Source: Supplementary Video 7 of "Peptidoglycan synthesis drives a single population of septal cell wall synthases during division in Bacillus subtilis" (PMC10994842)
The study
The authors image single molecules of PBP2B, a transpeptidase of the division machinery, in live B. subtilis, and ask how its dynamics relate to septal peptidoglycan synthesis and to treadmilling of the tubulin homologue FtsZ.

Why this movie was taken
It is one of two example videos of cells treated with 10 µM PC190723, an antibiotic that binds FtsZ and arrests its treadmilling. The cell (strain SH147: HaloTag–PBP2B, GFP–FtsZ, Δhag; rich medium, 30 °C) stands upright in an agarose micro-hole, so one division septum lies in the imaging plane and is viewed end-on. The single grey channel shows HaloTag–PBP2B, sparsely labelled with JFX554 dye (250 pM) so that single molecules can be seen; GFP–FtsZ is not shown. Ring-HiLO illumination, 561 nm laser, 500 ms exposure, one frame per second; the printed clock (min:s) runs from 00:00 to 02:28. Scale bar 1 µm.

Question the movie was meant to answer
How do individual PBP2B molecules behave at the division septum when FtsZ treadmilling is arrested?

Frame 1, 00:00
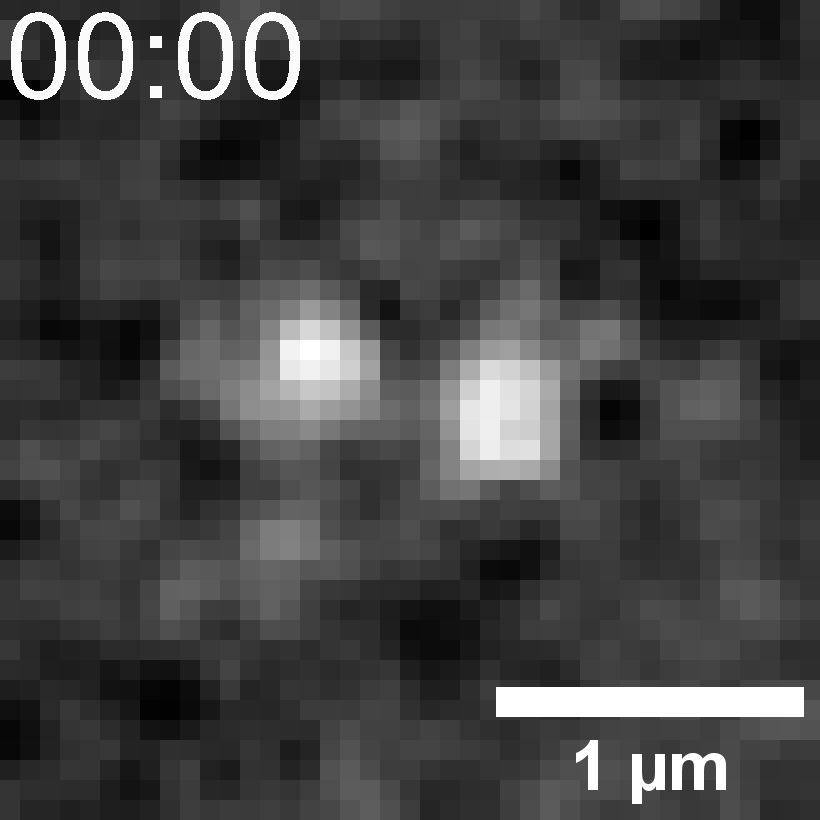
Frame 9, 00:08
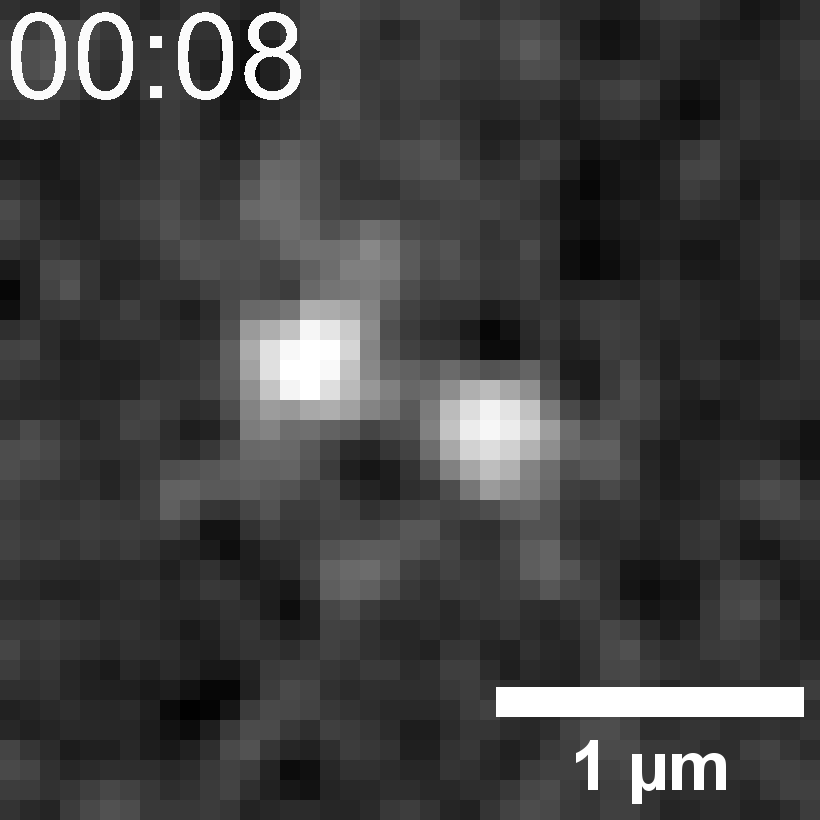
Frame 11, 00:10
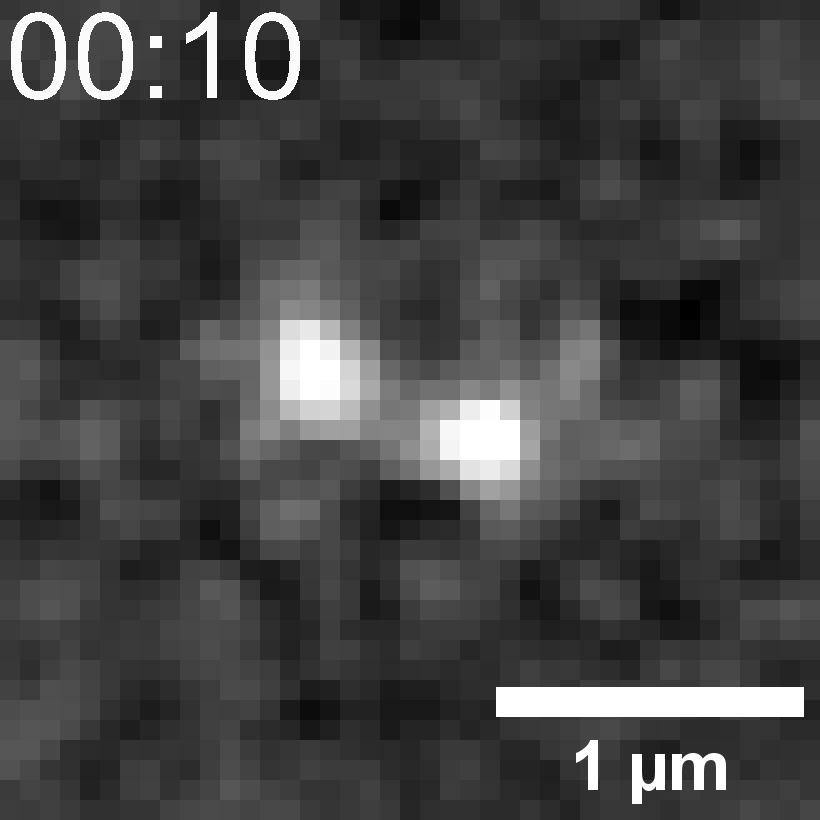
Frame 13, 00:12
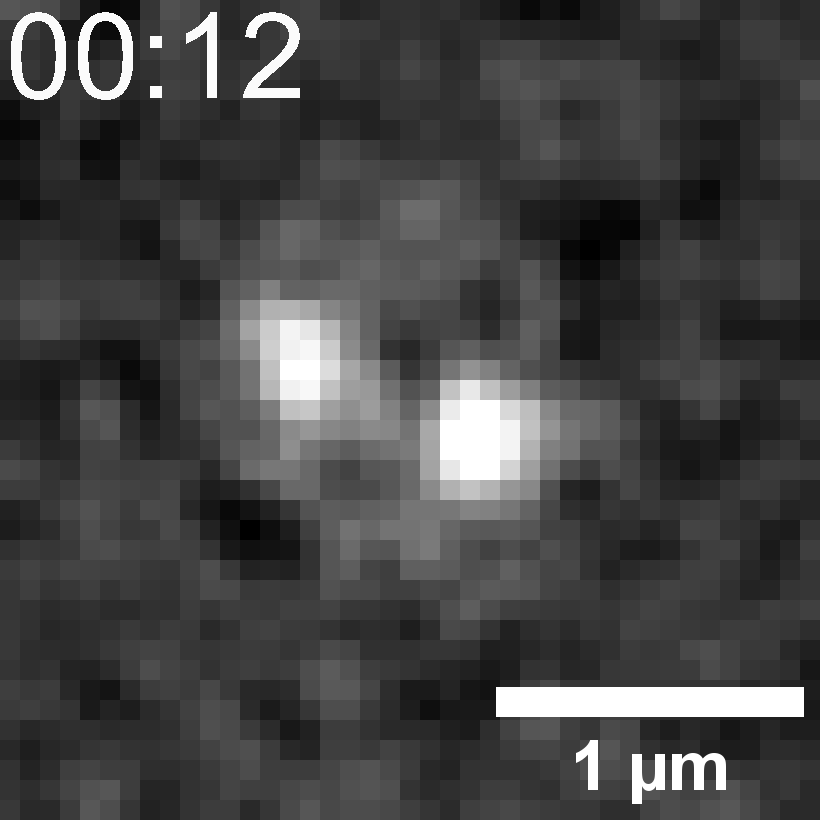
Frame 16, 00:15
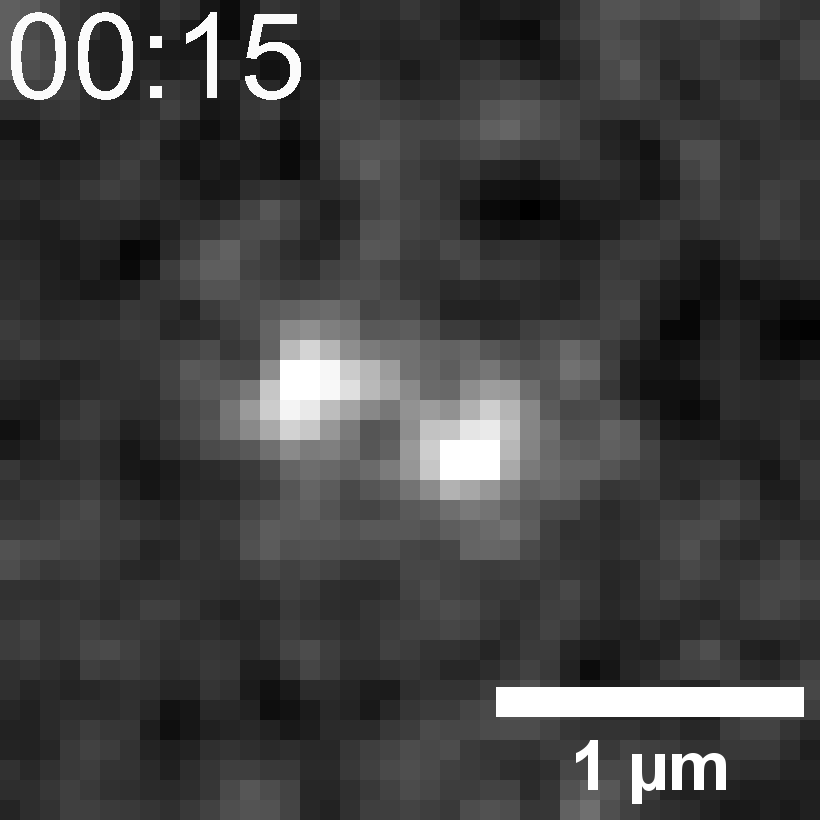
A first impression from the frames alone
One synthase runs, stops and runs again in one direction while treadmilling should be arrested. Seen: the molecule moves at about 13 nm/s for 25 s, gains nothing from 25 to 30 s, creeps on by 41 s, shifts 50-60 nm by 46 s, holds for about 11 s, advances about 80 nm by 65 s and then slows. Every net advance continues the same way around the plane. Known: a motion driven by strand synthesis depends on substrate and on room in the wall. Inference: one bound complex may switch between an active and a waiting state without leaving, which would lower its time-averaged speed and could make slow and stationary molecules look like separate populations. After 31 s there is no second molecule to exclude drift, so the later stops and starts are less secure than the first run.

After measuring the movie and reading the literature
One wall-building enzyme slows; repeated stops unproven
With the FtsZ scaffold frozen by a drug, one cell-wall-building molecule was seen to go around the division ring at about 13 nm/s and then at about 5 nm/s, but its later separate stops and restarts cannot be told from the apparent wandering of molecules that are not moving, and the source paper already shows run-pause-run tracks.

What could not be tested comes first. After 31 s nothing in the movie reports drift: the second spot is gone and the faint background fixes the cell only to about 30-100 nm. The late stops also fail a comparison with molecules that are not moving. Neither cause nor mechanism is tested.

The movie shows two PBP2B molecules on a ring of about 345 nm radius. Spot A travels along it until about 72 s. Refitting reproduces the reader's numbers: 13.5±0.5 nm/s for 25 s, no gain from 25 to 30 s, about +80 nm by 41 s, +50 nm by 46 s, an 11-s hold, +76 nm, then slower, always the same way.

The firmest part is a slowdown near 26 s from 13.8 to 5.3 nm/s, in this one track. Constant speed plus wander from four immobile or near-stationary molecules never matches it (0 of 112 overlapping windows). It is not beyond doubt: the least quiet control, in untreated cells, reaches a likelihood ratio of 101 against 120 and strays further from a line than A does, and A brightens by half just as it slows. Merging spots and ring geometry do not explain it.

The stop-and-go after that is weak. A hold as flat as 46-57 s appears in 31% of simulated steady tracks and a stall as flat as 25-30 s in 91%. Unscaled penicillin G wander gives no such hold (0 of 116), but the untreated near-stationary spot gives it in 57%. Relative to B, the 25-30 s stall is 4.7±5.3 nm/s, so it may not be a stop.

The slowdown is in 1 of 2 PC190723 tracks. In the other movie, A starts near-still, runs at 11.5 nm/s, and may stall at 89-97 s just before becoming erratic.

The source paper already holds the core idea. Fig. 3a appears to plot this track, steep then shallow. The text says molecules change state and 12% of runs end by becoming immobile; Extended Data Fig. 7 draws run-pause-run tracks. Speeds are per hand-drawn segment, so whole-track averaging is a small worry. Extended Data Fig. 5, the other PC190723 figure, has no tracks. Related switching is published for E. coli FtsN and the B. subtilis elongasome.

Conclusion: probably a real slowdown in one track, an unproven series of stops, and a switching idea that is not new. Whether such slow phases lower the mean speed under PC190723 is open; the paper's transition table, not available here, may answer it.

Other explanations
1. Constant speed plus noise for the whole track: for, the untreated near-stationary spot wanders enough to give LR 101; against, 0 of 112 windows reach 120. About 0.07. For the part after 26 s only: about 0.5.
2. Drift, cell rocking or refocus: for, smoothed residuals of two spots correlate 0.24-0.45 in penicillin G and 0.55-0.75 in untreated Video 1; against, the first run is relative to B. Cannot be tested after 31 s. As the source of the later steps about 0.45; as the source of the slowdown about 0.1.
3. Overlap or brief merging with another molecule near 26 s: for, brightness peak at 26-27 s and closest A-B approach (about 430 nm); against, simulated overlap gives little bias and A stays slow afterwards. About 0.15 for the 25-30 s stall.
4. Obstruction by neighbour B, which moves the other way: for, timing; against, over 400 nm apart, A stays slow after B ends, n=1. About 0.1.
5. Exchange of two molecules: for, similar brightness; against, A is continuous when B disappears. About 0.05.

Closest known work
Nearest: PMC10994842 (the source, passages opened): same protein, method and drug; state transitions and run-pause-run tracks shown. What is left: whether slow phases or pauses within runs are more common under PC190723, which may already be in its Supplementary Table 3, not seen.
PMC9525312 (passages opened): E. coli FtsN molecules switch between speeds, directions and stationary segments; different protein and species, no PC190723 in passages read.
PMC11208587 (passages opened): B. subtilis MreB elongasome switches between motile and paused (median pause 27 s) and can resume the original direction; same method, different machine.
PMC10994846 (passages opened): S. aureus FtsW velocity unaffected by PC190723; no pause analysis in passages read.
PMC6386697 (passages opened): S. pneumoniae PBP2x:FtsW motion depends on wall synthesis; no pause analysis in passages read.
PMC8079713: search listing only, not opened.

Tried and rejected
Ring geometry as the cause of the slowdown: rejected. Overlap bias: the first simulation had an indexing bug and is discarded; corrected in a check. White-noise null: too generous, because controls wander slowly. The first noise null left out the least favourable control; a check adds it and the maximum LR rises from 51 to 101, so the slowdown was lowered to 0.75. Background as fiducial: too imprecise. Common motion of A with B in this movie: uninformative, both move. The arc coordinate of other15 is poor (circle radius hit its bound). Duplicated frames: none. Clipping at 255 was modelled in the fits.

